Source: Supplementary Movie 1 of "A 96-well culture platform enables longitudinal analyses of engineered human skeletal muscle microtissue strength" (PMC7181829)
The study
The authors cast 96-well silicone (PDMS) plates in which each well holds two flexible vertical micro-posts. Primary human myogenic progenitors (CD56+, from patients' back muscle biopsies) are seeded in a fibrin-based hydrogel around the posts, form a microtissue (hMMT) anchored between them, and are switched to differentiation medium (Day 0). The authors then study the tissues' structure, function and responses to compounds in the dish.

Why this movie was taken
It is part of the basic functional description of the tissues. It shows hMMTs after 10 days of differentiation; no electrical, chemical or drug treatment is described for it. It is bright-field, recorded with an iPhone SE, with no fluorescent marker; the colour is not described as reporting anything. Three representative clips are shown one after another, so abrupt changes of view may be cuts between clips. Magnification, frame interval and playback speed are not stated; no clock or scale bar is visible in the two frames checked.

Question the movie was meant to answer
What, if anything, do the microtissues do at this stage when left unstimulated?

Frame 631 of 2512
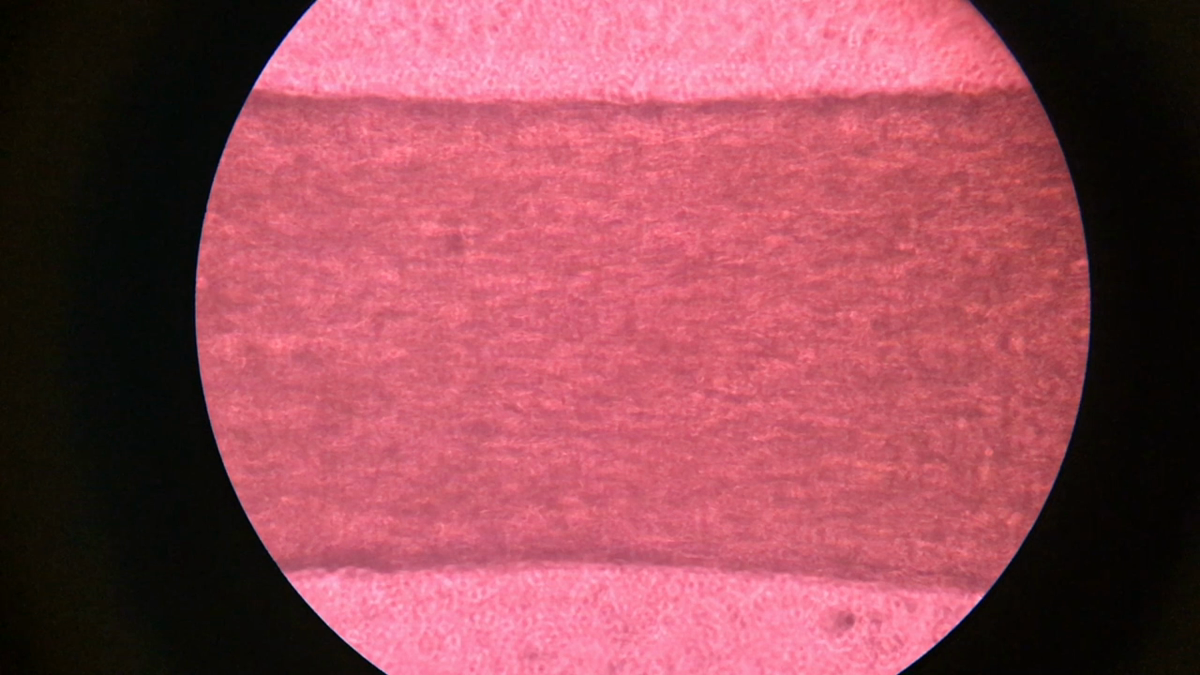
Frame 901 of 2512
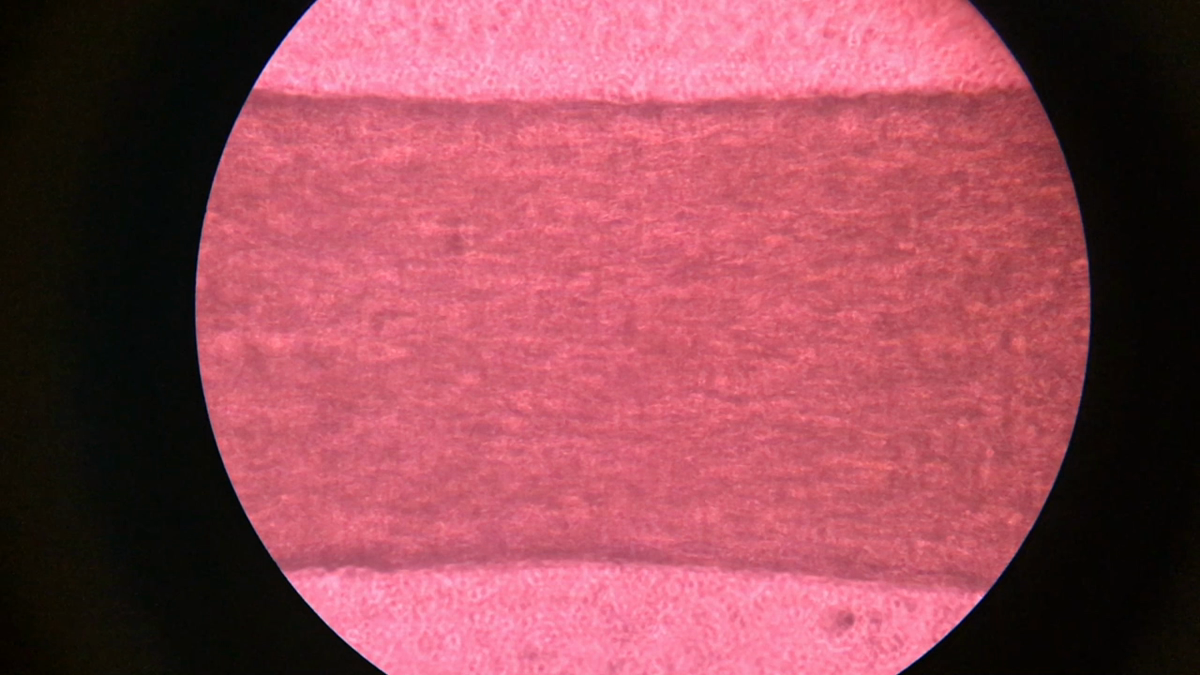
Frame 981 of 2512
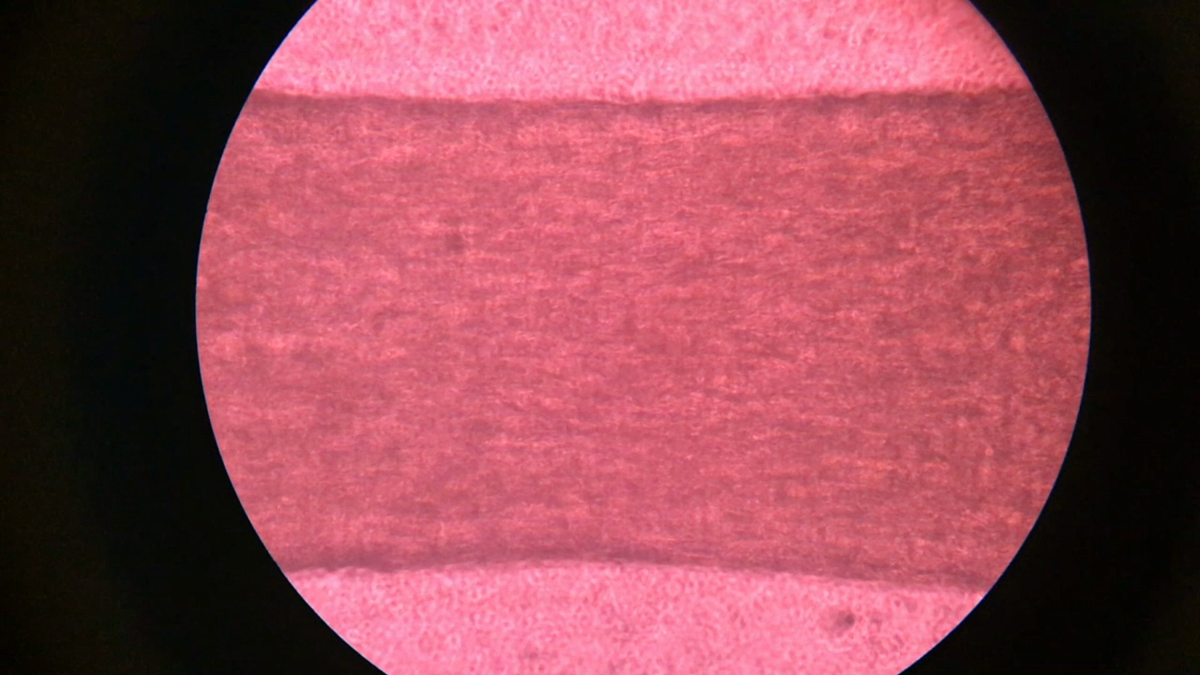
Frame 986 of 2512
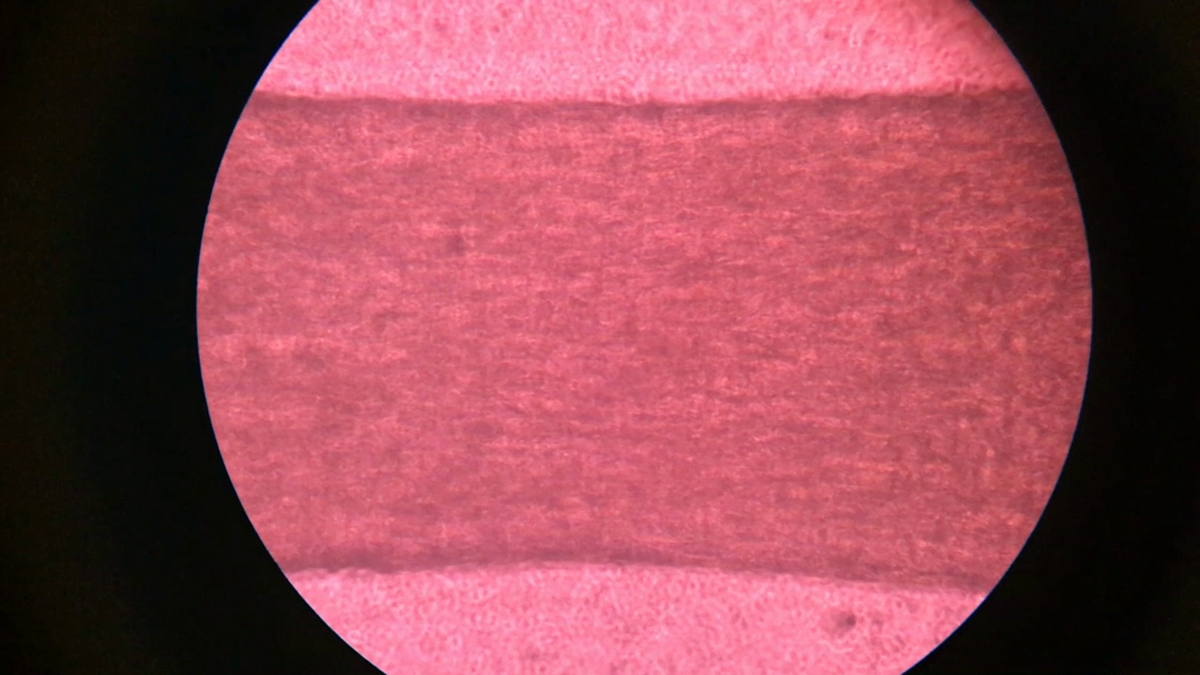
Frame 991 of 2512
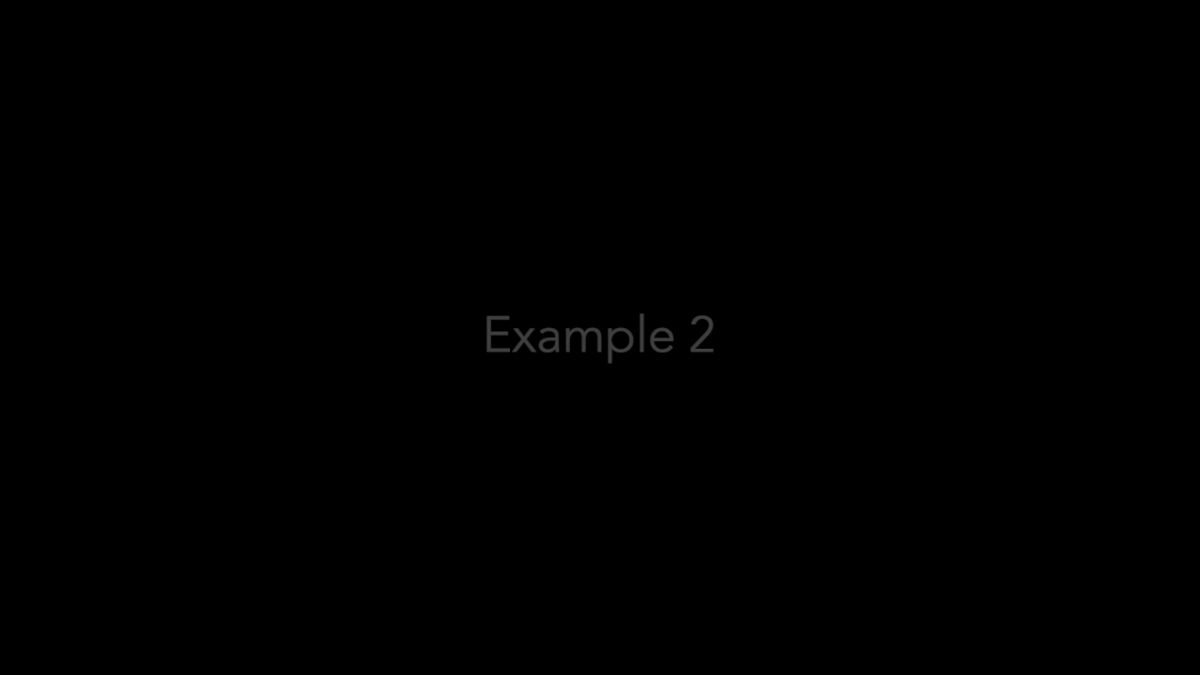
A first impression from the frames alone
Groups in the same strip change rate in opposite directions, so the quickening is not a simple whole-dish effect. In the first strip the main group's intervals fall from about 55–60 to 35 frames. The band beside it goes from every 35–40 frames to gaps of about 50 and 60 (near 671, 721, 781) and then stops. In the second strip the granular-end band falls from about 60–70 to 25 frames, its slower neighbour lengthens its last gap to about 120 (near 1316, 1411, 1506, 1591, 1711), and the straighter margin stays near 60–65. Warming, light or medium drift would reach all these cells together. Opposite trends therefore suggest each group's own excitability, or history-dependent fatigue or inactivation, sets its rate. A global change could still contribute if groups differ in sensitivity. Onset times come from the earlier frame-by-frame notes; the contact sheets are too sparse to show them.

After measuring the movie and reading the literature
Neighbouring muscle-fibre bands quicken, slow or stop separately
In one unstimulated lab-grown human muscle strip a band of fibres slowed and then stopped at full twitch size while its neighbour sped up, and in a second strip an edge band slowed slightly while two others sped up, so a uniform speed-up of the whole dish cannot be the only cause.

The cause is untested: there is no voltage, calcium, temperature or light record for these bands, and the other movies could not help. What can be judged is the timing.

Human muscle microtissues left alone at Day 10 twitch by themselves. The first reader claimed that bands in one strip change rate in opposite directions. I tracked local motion with background movement removed (5, 8), separated the sources (9), and re-timed seven of them with fixed regions or patch tracking (10, 20, 34, 40). Four quicken, two slow, one shows no trend.

Strip 1 supports the claim well. The main group's intervals shorten from about 50-65 frames to 35. The band beside it lengthens from 35 to 40, 50 and 60, then stays silent for its last 200 frames; both trends survive correction for multiple tests (40). Two beats hidden by the zoom change were recovered separately (15). The final twitch is as large as the three before it, the band rests relaxed, and sharpness is unchanged (15, 20, 34). So defocus, contracture and gradual weakening are poor explanations; failure to be triggered is an inference. Beats below the bleed-through level cannot be excluded.

Strip 2 supports it more weakly. The granular-end band quickens from 70 to 30 frames and the lower margin from about 40 to 25. The top margin, called steady by the first reader, slows from 55-60 to 70. The slow neighbour's gaps are 92, 98, 85 and 120, which is no trend (40). One further source that seemed to quicken did not repeat in independent tracking and is withdrawn. In strip 3 the main group goes from 60 to 40, suggestive but not significant after correction (40).

A uniform change in one direction therefore cannot be the only cause in strips 1 and 2. A shared influence with opposite effects on different fibres remains possible, so the step to each group's own excitability is only partly supported. Interaction is another option: band and main group fire within five frames of each other on three beats just before the band stops (40), but in one case only.

The passages read and all six main figures report spontaneous contraction without rates or trends (2, 21, 22, 38, 41, 42, 43). Spontaneous twitching in human myobundles that ends within days is known (28), and fibrillation from sodium channels is known (33). What is left as new is timed opposite trends in neighbouring bands, with one slow-then-stop; eight title-and-abstract searches found no match. It is a modest new case of a known kind.

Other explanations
1. Single uniform change acting with the same sign on all (warming, light, medium): contradicted as sole cause by opposite signs in strips 1 and 2, about 3%. A global change with opposite effects on different cells is not excluded, about 35%.
2. Focus loss, masking or camera motion: sharpness constant (15), background motion SD 0.09 px (34), band beats resolved both together with and apart from main beats (40). About 3%.
3. Playback speed: cannot give opposite trends at once in one clip. Below 1%. Movie S2's 59-60-frame period at 0.5 Hz implies 30 frames/s there (20); for S1 this is assumed.
4. Contractile fatigue: no fall in twitch size before the stop (20). About 10%.
5. Contracture mistaken for silence: relaxed baseline (34). About 2%.
6. Interaction with the faster neighbour (overdrive-like suppression): band and main fire within 5 frames at 626, 666-671 and 711-716, as the main interval becomes shorter than the band's, and the band stops after one more beat (40). Against: the band had already gone from 35 to 40 before that, and earlier phases vary widely. One case. About 15-20%.
7. Chance drift: unlikely for the strongly trending sources; likely for the 120-frame gap in the slow strip-2 group and possible for strip 3.
Rivals overlap.

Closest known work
Nearest opened: PMC4337710 (passages read), human myobundles: spontaneous twitching from 3-5 days of differentiation that usually ends within a few days, shown as a video. Same: human 3D tissue twitching by itself. Differs: no per-band timing in passages read. Left as new: timed neighbouring bands with opposite trends, and one slow-then-stop within a single recording.
PMC5095645 (passages read), rat myotubes on electrodes: spontaneous action potentials, often near-synchronous bursts implying coupling; electrical independence is called the expectation for mature myotubes. Differs: no opposite rate trends in passages read.
PMC5760720 (passages read), hPSC muscle bundles: spontaneous contraction and calcium; no per-group rates in passages read.
PMC4273590 (passages read): fibrillation from spontaneous sodium-channel activation (citing Purves & Sakmann 1974) supports the mechanism class; it also notes that primary human myotubes commonly do not contract spontaneously in 2D.
From memory only, not tested: single denervated fibres fibrillate rhythmically and stop independently.

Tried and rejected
Withdrawn: quickening of a lower-half strip-2 source, not repeated by patch tracking (40). Rejected: slowing of the slow strip-2 group (10, 40). Downgraded: strip-3 quickening, not significant after correction (40). Seen but not counted: a strip-1 source with only two beats (391, 466) and a weak lower band there with irregular peaks (9), too few or unclear to trend; secondary groups in strip 3 too weak to time (20). Displacement-based separation (8) mixed groups and its peak finder was mis-scaled. Calcium-movie factorisation only recovered held frames (16). First patch-tracking run failed on a software argument (30), rerun worked (34). Residual dips of 0.11-0.20 in the silent band after 800 (20) coincide with main-group beats and are read as bleed-through; very weak band beats below that level cannot be excluded.

